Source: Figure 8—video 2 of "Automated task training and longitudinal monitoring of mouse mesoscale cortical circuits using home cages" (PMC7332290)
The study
The authors build a home cage in which group-housed mice head-fix themselves, learn a licking task for water, and have their dorsal cortex imaged through a transcranial window.

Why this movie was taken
It shows one trial type in one trained male mouse (8423, tetO-GCaMP6s x CaMK-tTA). In no-go trials a pulsed vibration is given and the mouse should not lick; GO=1 marks trials in which it correctly did not lick. No water is given. The movie is an average of many trials, widefield GCaMP6s fluorescence, shown as pseudo-coloured dF/F (colour bar -6 to 12, units not printed; the colour map differs between the first and last frames). Both hemispheres are seen from above; dark blue is masked background. Axes are pixels (64 x 64; window about 8.2 x 8.2 mm). Frames are 100 ms bins showing the maximum dF/F. The printed clock runs from -2.5 to 2.5 s, with cue onset at 0 s; a red bar at the top marks the cue.

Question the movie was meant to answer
Does cortical activity change around the no-go cue, and if so when and where?

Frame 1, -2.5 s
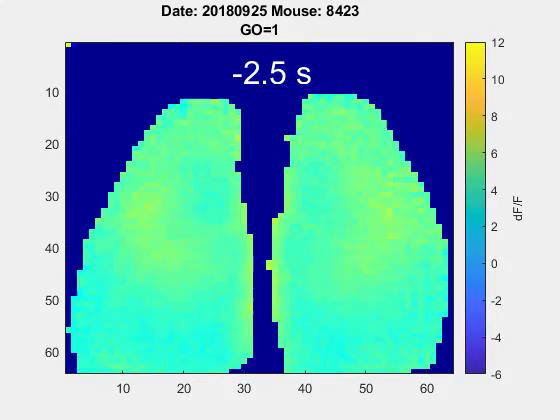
The dorsal cortex of a head-fixed mouse is resting 2.5 s before a cue that tells it to withhold licking. Excitatory neurons in both hemispheres express GCaMP6s, which brightens when spiking and synaptic input raise their calcium. Each pixel therefore pools many cell bodies, dendrites and axons, with a slow decay that outlasts the spikes. The narrow end of each hemisphere is probably frontal, with motor cortex, followed by somatosensory cortex laterally and retrosplenial and visual cortex toward the back. Normally, vibration drives receptors in the skin and deeper tissues, whose signals pass through the thalamus to somatosensory cortex and on to motor areas, where a lick can be released or suppressed. The trial tests how much of this circuit responds when the correct action is no lick.

For now, activity is diffuse and nearly mirror-symmetric, as expected from callosal links and shared brain-state inputs. dF/F is about 2.6 in a lateral patch, probably somatosensory, 2.4 frontally and 1.4 posteromedially. These values appear to be referenced to each point's own average before the cue, so the lateral patch is furthest above its own average; it need not be firing more than its neighbours. Averaging cancels activity not locked to the trial, so the gradient may reflect a consistent posture, movement or expectation. Blood-volume changes could also contribute.

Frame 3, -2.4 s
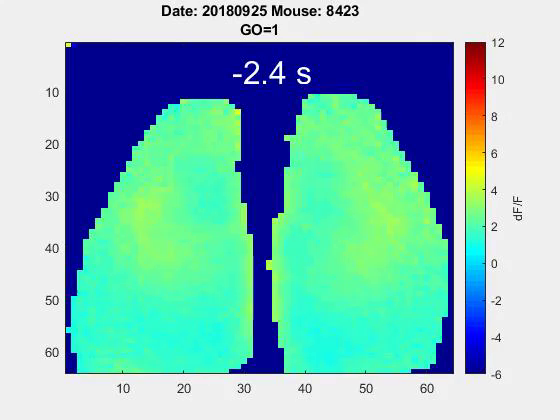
The cortex keeps the same bilateral pattern and is perhaps edging upward. Over this 100 ms the average rises by about 0.1 dF/F, most in lateral, probably somatosensory, cortex (roughly 2.6 to 2.75) and hardly at all posteromedially, where it stays near 1.4. An area medial to the lateral band, perhaps motor or medial limb cortex, remains lower at about 1.9. A step this small is close to frame-to-frame flicker, so one bin cannot establish a trend. GCaMP6s signals usually decay over hundreds of milliseconds or more, so it also cannot separate steady firing from the tail of earlier activity.

The colour bar is swapped between these frames, but the image already used the present scale, so the swap does not represent a change in calcium. The cue is still 2.4 s away, and whether this modest, shared level is a stable baseline or part of a slower change is not yet clear.

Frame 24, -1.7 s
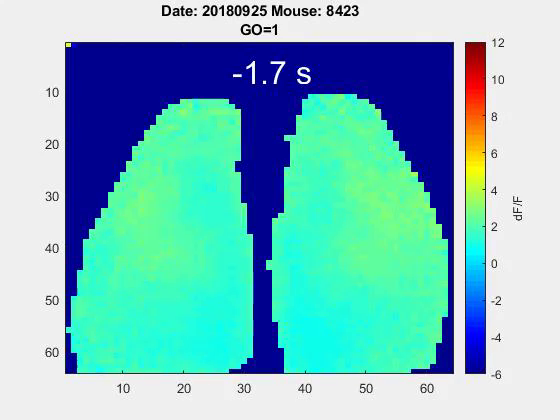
Cortical activity rises slightly and then subsides across both hemispheres, all well before the cue. The lateral, probably somatosensory, band peaks at about 3 dF/F near -2.2 s, with the lateral margin a little stronger in one hemisphere. It then fades to about 2.2, while medial cortex reaches about 1.6 and posterior medial cortex about 1. The fall is larger than the flicker and is shared by frontal, lateral and medial cortex, so a common influence is likelier than one area switching off.

Neurons probably fire less as a movement ends or arousal settles, with GCaMP6s decay smoothing the decline. To survive averaging, such behaviour must recur at a similar time, perhaps because trial timing requires a quiet period, or be large in a few trials. Blood volume could contribute, since the strip beside the midline, near the large sinus, also dims, on one side by twice as much as somatosensory cortex. The period before the cue is therefore not a flat baseline: a cue response must be judged against this drift.

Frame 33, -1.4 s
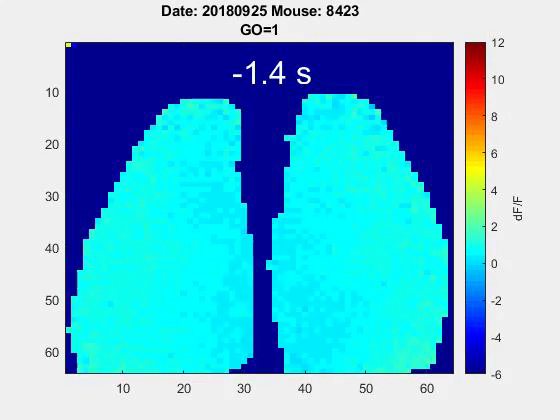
The cortex keeps quieting, and its regional pattern nearly disappears as every area converges toward zero. Over about 300 ms the lateral, probably somatosensory, band drops from about 2.2 to 0.8 dF/F and frontal cortex from 2.0 to 0.6, while medial cortex falls from 1.6 to 0.5 and posterior medial cortex from 1.0 to 0.4. Both hemispheres change together, and no edge of decline travels across them. A common influence is therefore scaling many areas at once, most strongly somatosensory and frontal cortex. That unevenness argues against a uniform loss of light alone.

Probably many excitatory neurons have reduced firing after a movement or a period of higher arousal, and calcium unbinding from GCaMP6s sets part of the pace. Rising blood volume after earlier activity could also absorb light and deepen the fall. Active inhibition cannot be inferred: zero dF/F marks each point's own pre-cue average, not silent neurons. The fading pattern is partly a consequence of that reference, because areas with large and small swings meet where each passes its average, so it does not show that regional differences in firing have gone.

This decline is not evidence that the mouse is preparing to withhold licking. The same mouse's go and false-alarm trials show a similar fall through zero before the cue.

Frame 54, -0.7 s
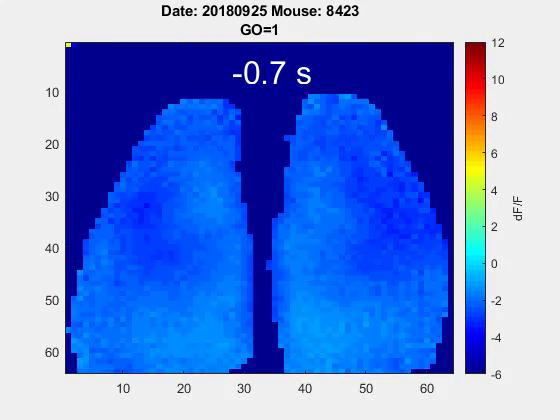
The whole cortex continues the same decline, and the areas that swing most, lateral somatosensory and frontal cortex, now lie furthest below their averages. Every region passes zero at nearly the same time, about -1.3 s, and the fall slows from about -0.9 s. By -0.7 s the lateral, probably somatosensory, areas reach about -2.8 dF/F and frontal cortex about -2.5, while medial cortex is near -2 and posterior medial cortex near -1.5.

The regional pattern therefore looks upside down compared with the start, but no second process is needed to explain it. dF/F here is relative to each point's own pre-cue average, so one shared decline, larger in somatosensory and frontal cortex, must put those areas highest early and lowest late. What the movie shows is that they fall most, by about 3.5 dF/F since -1.4 s against about 2 posteriorly. A drop in arousal or movement could do this, because whisking, licking and posture supply touch and self-motion input to these areas; the mouse may be coming to rest. Without video of its behaviour, that remains a guess. Delayed blood-volume increase after the earlier activity could deepen the trough. Negative dF/F means below the reference, not inhibition, and the cue is still 0.7 s away.

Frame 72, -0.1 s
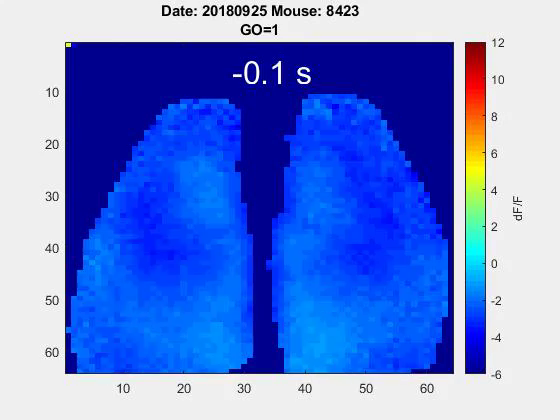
The cortex has bottomed out into a quiet plateau, the state in which the cue will arrive. Activity falls only slightly further, reaching its minimum at about -0.4 s, and the decline is again shared: frontal, probably motor, cortex and lateral, probably somatosensory, cortex each lose about half a unit, to near -3 and -3.2 dF/F. Medial cortex settles near -2.2 and posterior medial cortex near -1.5, in both hemispheres. From the minimum, most areas hold within about 0.1-0.2. The exception is the frontolateral margin, perhaps orofacial sensorimotor cortex, which climbs by about 0.3-0.4 by -0.1 s.

Joint quieting of frontal and somatosensory areas fits less movement, since these areas are strongly coupled and movement engages both, so the mouse is probably still. GCaMP6s decay alone should flatten out as calcium reaches its resting level, and lingering blood-volume absorption could help hold the signal down. The small frontolateral climb could be anticipation, slight mouth or face movement, or the first sign of recovery. The plateau, not the earlier elevated period, is the fair baseline for a cue response, although slow recovery from this trough could mimic a small one.

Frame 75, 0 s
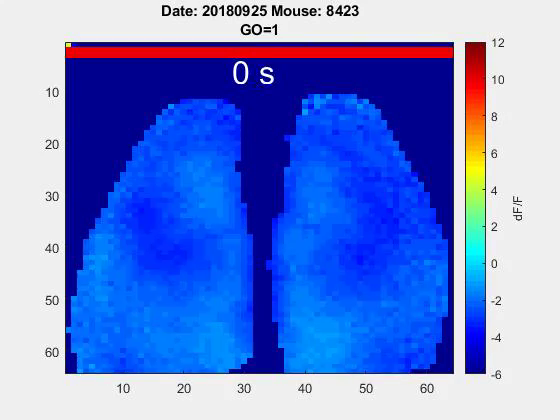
The vibration cue has now begun, as the cue bar shows, but the cortex has not visibly responded. Lateral, probably somatosensory, cortex stays lowest at about -3 to -3.5 dF/F, with medial and posterior areas near -1.5 to -2 in both hemispheres. Frontal cortex looks marginally higher, but the difference is patchy, strongest in noisy pixels at the window's edge, and no larger than flicker.

This silence does not mean the vibration has failed to reach cortex. In other rodent work, touch signals reach somatosensory cortex through the thalamus within roughly 10-30 ms, but GCaMP6s fluorescence takes about a hundred milliseconds or more to build, so the first spikes could be hidden in this bin. The frame mainly confirms that the cue arrives on a quiet plateau. A sensory response should next appear as a quick, localised rise, whereas recovery from the trough would probably be slower and broader.

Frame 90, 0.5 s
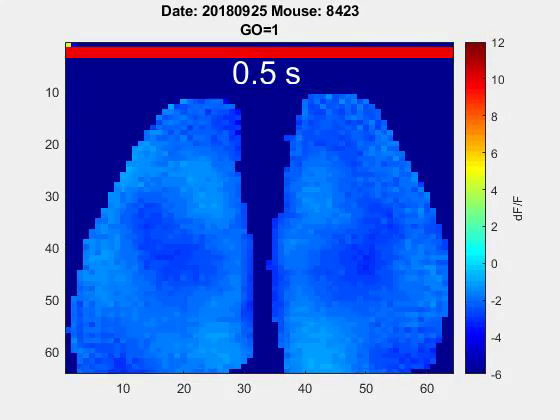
The frontolateral margin of both hemispheres, perhaps orofacial sensorimotor cortex, lifts clearly during the half-second cue while most of the cortex changes little. It rises from about -3 dF/F just before onset to about -1.9, the largest gain in the window. In other mice, tongue-jaw motor cortex lies 2.1-2.6 mm lateral and 1.5-1.8 mm anterior to bregma (PMC6859494), which roughly fits this place, although bregma is not marked here. Somatosensory, medial and frontal cortex gain only about 0.5, the somatosensory trough remaining lowest at about -2.6. Posterior medial cortex barely moves, and posterior lateral, probably visual, cortex does not rise.

The gain is therefore localised, but it is not a sharp sensory volley. This margin was already climbing before onset, and its overall slope during the cue is only a little steeper, with the largest step in the first 100 ms. The vibration may add to a rise driven by expectation or small mouth and face movements. The rise is not a signature of withholding, because the same mouse's go and false-alarm trials show a similar frontolateral gain of about 0.8-1.5 by this time. Blood volume is a real alternative at this size: inert GFP signals can change by around 1% with running (PMC12119086). Excitatory-cell calcium cannot show which inhibitory neurons are acting.

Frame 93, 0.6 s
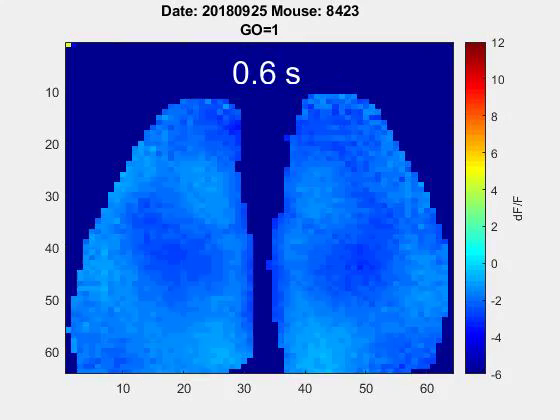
The vibration has ended, since the cue bar is now off, and posterior and lateral cortex rise a little as it stops. Posterior lateral, probably visual, cortex gains about 0.4 dF/F in this bin and the lateral margin about 0.3, beyond their flicker, while posterior medial cortex gains 0.2. Somatosensory cortex rises about 0.15, to -2.5, and frontal cortex does not change. The step is small but bilateral, and it reaches areas that had stayed flat during the cue.

In other work, some touch neurons fire at stimulus offset, but GCaMP6s rises slowly and still carries firing from during the cue, so this could also be a delayed response or a change of arousal. Similar steps of about 0.25-0.4 in posterior lateral cortex occur at this time in the same mouse's go and false-alarm trials, so it is not specific to withholding. In those go trials it is part of a wider rise. The vibration may drive neurons weakly, adapt them quickly over its pulses, or act mostly outside the window.

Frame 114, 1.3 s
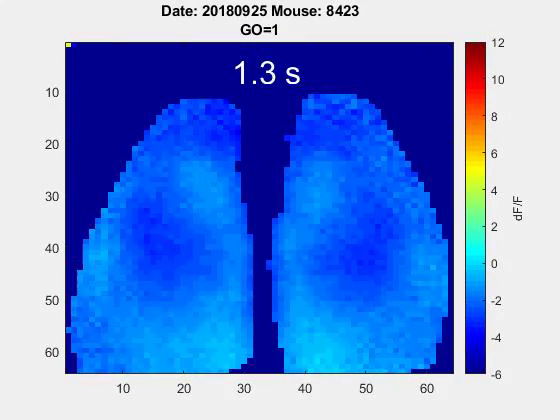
The cortex is diverging: frontal and somatosensory areas quiet again while posterior medial cortex, probably retrosplenial and medial visual, holds its gain. The broad lift continues to about 0.7 s. After it, frontal, probably motor, cortex falls from about -2.3 to -2.9 dF/F by 1.3 s in both hemispheres, the somatosensory trough from about -2.4 to -2.8, and the frontolateral margin from about -1.8 to -2.3, giving back roughly half of what it gained around the cue. Posterior medial cortex had risen to about -0.9 by 0.7 s and only creeps on to about -0.8. The trough lies mid-hemisphere, so it is probably limb, trunk and medial whisker cortex; "lateral" was too loose, as the far lateral margin stays higher.

The lift around the cue was therefore transient in front, and no delayed motor surge has emerged. Renewed sensorimotor quieting fits a mouse staying still without licking. In the same mouse's rewarded go trials, by contrast, these areas rise steadily over this interval. A fall in front with no fall behind argues against a uniform blood or light effect, though regional blood-volume differences could contribute. Posterior neurons may stay relatively more active during quiet wakefulness, but this is a guess, and the changes are small.

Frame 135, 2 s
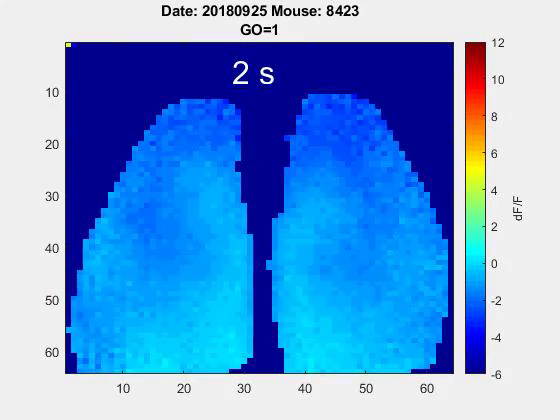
The cortex is now climbing out of its long trough, about a second after the vibration ended. Frontal and somatosensory activity reaches a low at about 1.4 s, turns slowly, then rises in both hemispheres from about 1.7 s, fastest near 2 s. The somatosensory trough goes from about -2.9 up to -1.5 dF/F. Medial motor-side cortex reaches about -1.2, the strip beside the midline about -0.7, and posterior medial cortex about -0.2. Frontal, probably motor, cortex gains less and becomes the lowest region, near -2.1 to -2.5.

The rise is too late and too widespread for a direct vibration response. Neurons are probably firing more as arousal returns or the mouse resumes small movements, perhaps expecting the trial to end; the somatosensory gain could be touch and self-motion input returning. Frontal cortex lagging gives no sign of a large, time-locked lick command. Falling blood volume could also brighten the tissue, including the midline strip, which gains as much as somatosensory cortex. The front-back difference persists, with posterior medial cortex still about 2 units above frontal cortex.

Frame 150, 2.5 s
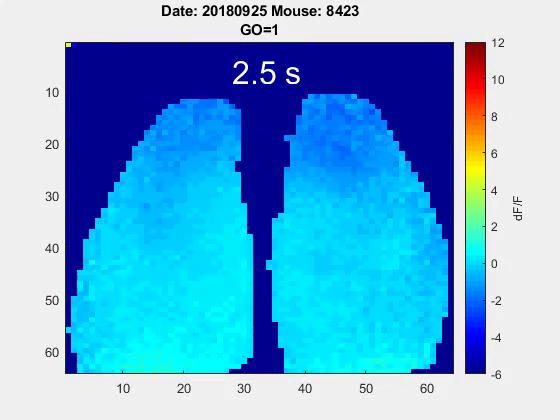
The cortex keeps recovering in both hemispheres, and the somatosensory trough all but fills in. Over half a second it rises from about -1.5 to -0.2 dF/F, with a pause near 2.3-2.4 s. Posterior medial cortex reaches about 0.3 and medial motor-side cortex -0.3 to -0.6. Frontal, probably motor, cortex also gains, but only to about -1.3 in one hemisphere and -1.7 in the other, and stays lowest.

Somatosensory cortex gains most, about 1.3 against 0.8 frontally, so this is more than a uniform brightening. Drive to its neurons is probably returning as the mouse moves, whisks or becomes more aroused, though falling blood volume may add to it. By this time the same mouse's frontal cortex stands at about 6 in rewarded go trials and 3 in false alarms, so no comparable lick-related activation appears here. The frontal lag itself is not proof of withholding, because frontal cortex also lags somatosensory cortex in the false alarms.

Across the movie, the largest changes are this late rise and the pre-cue decline. Around the cue, only the frontolateral margin rose by about 1 unit, starting before onset, with smaller broad gains. Correct withholding thus involves no strong dorsal cortical activation in this mouse, but inhibition remains untested.

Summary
The mouse's dorsal cortex links touch input, arriving through the thalamus, to motor areas that can release or withhold a lick. GCaMP6s in excitatory neurons reports their pooled calcium, slowly and with some blood-volume influence. dF/F here is relative to each point's own pre-cue average, so it shows swings, not absolute firing. Activity peaks near -2.2 s, at about 3 dF/F in probably somatosensory cortex and 1.5 posteromedially, then falls everywhere together. All areas pass zero at about -1.3 s and bottom out at about -0.4 s, at -3.2 and about -1.6. Less movement or arousal probably drives this shared decline, which is largest in somatosensory and frontal cortex.

The vibration begins at 0 s on this quiet plateau and is off by 0.6 s. A bilateral frontolateral area, perhaps orofacial cortex, climbs by about 1 unit between just before the cue and 0.5 s, while most areas gain half a unit or less. Posterior and lateral cortex step up slightly at 0.6-0.7 s. By 1.3 s frontal, frontolateral and somatosensory cortex quiet again while posterior medial cortex holds. From about 1.7 s activity returns widely. By 2.5 s the somatosensory trough is nearly filled and frontal cortex remains lowest.

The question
Yes, but modestly. The largest fall is complete before onset (-2.5, -1.4 and 0 s frames), and the largest rise starts about a second after the cue ends (2.5 s frame). Around the cue itself, the frontolateral margin rises from about -3 to -1.9 by 0.5 s in both hemispheres, then partly reverses by 1.3 s. It begins about 0.4 s before the cue, so the vibration cannot be its only cause. Somatosensory cortex shows no sharp response.

Other movies of this mouse show the pre-cue decline and the frontolateral rise in go, early-lick and false-alarm trials too, so neither is specific to withholding. What differs is what follows: in the lick trials somatosensory and frontal cortex climb to about 3-6 by 2.5 s, but here they stay below zero. The movie gives no trial variance, behaviour or blood-volume correction, and comes from one mouse.

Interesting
1. One shared spatial pattern accounts for almost all of the pre-cue decline, about 99% of its variance, strongest in somatosensory and frontal cortex. The apparent reversal of the map, highest early and lowest at the cue, follows from the self-referenced baseline. The mouse may stop whisking or licking before each cue. I am confident of the shared decline, but not its cause. Behaviour video with movement regression, plus reflectance imaging to correct for blood volume, would test it.

2. The frontolateral rise straddles cue onset. It could mix anticipation or small mouth movements with a vibration response. Confidence in its place is good, in its cause low. Aligning single trials to jaw movement, and giving cues at unpredictable times, would separate these.

3. At 2.5 s frontal cortex stays low while other areas recover, more clearly in one hemisphere. It also lags somatosensory cortex in false alarms, where the mouse licked, so the lag alone does not mark withholding; the low overall level may simply reflect less movement. Silencing or activating frontal cortex in this window would test its role.

